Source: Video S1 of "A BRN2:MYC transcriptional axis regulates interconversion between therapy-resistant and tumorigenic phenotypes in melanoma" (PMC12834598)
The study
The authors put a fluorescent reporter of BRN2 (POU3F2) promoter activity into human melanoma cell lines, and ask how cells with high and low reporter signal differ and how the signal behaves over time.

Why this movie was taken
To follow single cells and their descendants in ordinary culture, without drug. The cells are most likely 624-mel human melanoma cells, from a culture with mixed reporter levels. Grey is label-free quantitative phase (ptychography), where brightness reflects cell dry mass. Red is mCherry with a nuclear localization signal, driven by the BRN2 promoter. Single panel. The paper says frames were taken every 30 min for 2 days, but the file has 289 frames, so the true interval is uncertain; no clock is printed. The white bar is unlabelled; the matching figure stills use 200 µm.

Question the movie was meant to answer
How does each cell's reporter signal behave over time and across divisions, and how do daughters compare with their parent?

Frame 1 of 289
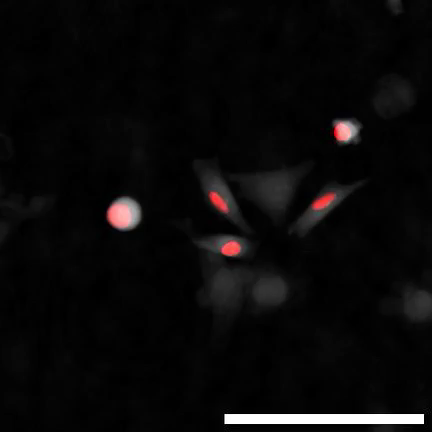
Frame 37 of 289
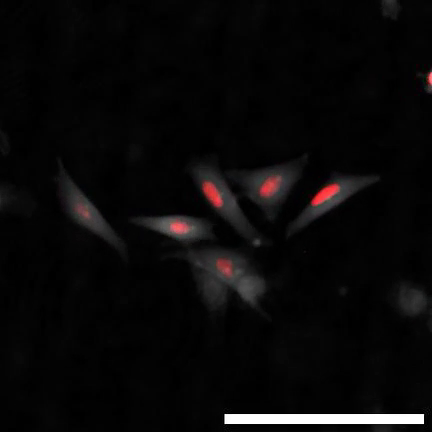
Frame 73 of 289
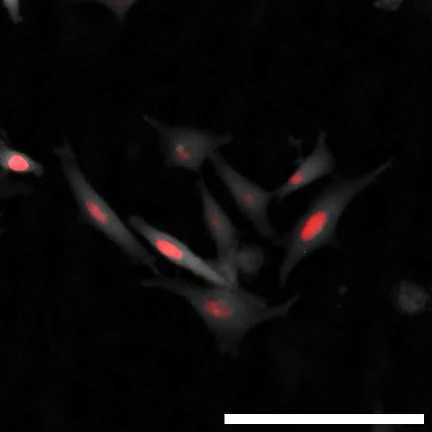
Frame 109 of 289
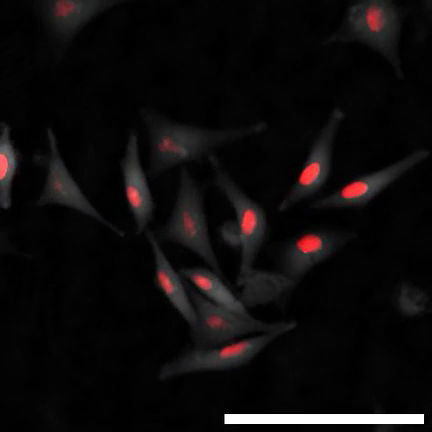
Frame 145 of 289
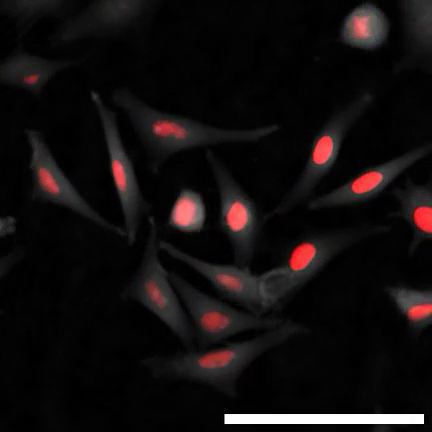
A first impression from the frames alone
Reporter rank inverts between two families within one division. Seen: at frame 1 the elongated cell is bright and the triangular cell blank. They divide close together (about frames 66-72). By 109-145 both daughters of the initially blank cell are strongly labelled, whereas both daughters of the initially bright cell are dim and patchy. The triangular founder was already rising, and the elongated one falling, before they divided. Inference: the direction of change may carry through mitosis better than the level does, and sisters may inherit a promoter trend. The bright daughters are also more compact, so thickness may exaggerate the inversion.

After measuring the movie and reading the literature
Apparent reporter swap mostly reflects cell shape
Two neighbouring melanoma cell families seem to swap bright and dim reporter signal, but when the same cells round up to divide the two mothers match and three of the four daughters nearly match, so most of the swap probably comes from how flat cells are displayed.

Content could not be tested directly: only a clipped colour overlay exists, and the many-lineage comparison of parent slope with parent level was not run. What follows covers two families, six cells, plus one control family.

On screen the first reader is right. E divides at 67-68, T at 70-71, and all four daughters can be followed. E's displayed red rises to 41k and falls to 22k; T rises from nothing to 32k and passes E before either divides. At 130-144 T's daughters show 63-67k, E's 12-24k.

Mitosis offers a comparison at matched shape. Round, E measures 66.1k and T 66.7k; control R is 87k. A cycle later E's 'dim' daughters reach 68-70k, T1 63-68k and T2 80-83k. So the founders are equal, one T daughter equals E's, and the other stays above. A third to a half of the red pixels are clipped, so I scaled and re-clipped a round cell: five-fold more red would read about 104k, two-fold 82k. A five-fold gap is excluded; up to two-fold for T2 is not.

The display also changes too fast for stable mCherry. E2 goes from 8k to 70k in five frames, and T1 loses 36% as it spreads without dividing. In the other movie 3 of 3 visibly blank cells flash red on rounding. A subtraction or threshold step that hides weak flat nuclei would explain this, but that step is inferred.

Some results go against me. Across 36 matched rounding events, red before rounding does not predict red when round (rho 0.15), so the round-cell measure is not validated by the survey. Grey does not predict red in the six daughters, and R2 is as thin as E1 but far brighter. Up to half of the round-cell signal may be background.

The paper leans the same way. E is its cell 1, and E's daughters are labelled high at about frame 140. The left plot of Figure 3C fits E's division times and shows mCherry per mass rising throughout E's cycle; identity by timing is my inference. Figures 5J and S6 plot slopes for single cells, not parent-daughter pairs.

That direction of change passes through mitosis better than level is not supported: two families, a fall in E not seen when round, and E1 rising after its seemingly falling mother. Family memory of mean activity is known in mouse stem cells (PMC6418128). Whole-cell raw mCherry over many lineages would decide it.

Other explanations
1. Real but smaller divergence, exaggerated by display. For: T2 above E daughters (1 of 2 T daughters), up to about 2x after clipping; R2 against E1 at equal grey. Against: founders equal; T1 equal to E1 and E2. About 20%.

2. A full 3-5-fold real inversion hidden by clipping. Against: re-clipping test predicts about 92-104k for 3-5x; T1 63-68k, T2 80-83k. About 5%. It would need the round-cell measure to be wrong for another reason; the weak survey correlation (rho 0.15, n=36) keeps this alive.

3. Inherited trend rather than level. Needs parent and daughter slopes over many lineages in raw data: not run, because display slopes are unreliable. For: T rose, E fell on display, sisters match (2 of 2 families). Against: E1 rises from 2k to 24k at 74-144 after a mother that seemed to fall; E's fall disappears on rounding. About 4%.

4. Misassigned daughters: both divisions resolved. Under 1%.

5. Field-wide focus or lamp change: E/R falls 0.95 to 0.44 while T/R rises from 0.2 to 0.6-0.77, so the change is cell-specific. Not the main cause.

6. Autofluorescence or bleed-through in round cells: 3 of 3 blank cells show 26-33k when round, so up to about half of E's and T's 66k may not be reporter. It would compress differences; subtracting about 30k leaves E and T equal, T1 equal to E's daughters and T2 about 1.3x. Cannot be separated here from real weak reporter.

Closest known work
PMC12834598 (source, opened): same movie and cell 1; reports two-way switching and trends that persist across divisions. Differs: no E-T comparison, and calls E's daughters high.

PMC6418128 (opened, passages around search words; nearest outside paper): short-lived luciferase reporters in mouse ES cells; sisters are correlated and synchronous and mothers transmit mean activity. Same: family memory of transcription. Differs: about 50 sister pairs per line, short-lived reporter, mean activity and not slope.

What is left as new: no biology shown; only the caution that this video's red overlay under-reports flat cells.

Abstract only, not opened: PMC10628298 (memory and state switching in untreated melanoma), PMC12271079 (model of inherited transcription rates), PMC11368818 (widefield artefacts in microbes).

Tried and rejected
- Field-wide fluctuation as cause: rejected, E/R and T/R diverge.
- Grey level alone as predictor of red: no correlation in 6 daughters, so thickness alone is not enough.
- Automated survey of rounding events: 76 events, 36 with a matched nucleus; rho 0.15, p=0.39 (all 76: 0.18, p=0.11). It does not validate the round-cell measure and counts against full confidence.
- Clipping as the whole reason for equality: tested by scaling and re-clipping; cannot hide five-fold, can hide part of two-fold.
- Parent slope against level over many lineages: not run; display slopes unreliable.
- Repeated frames: none.

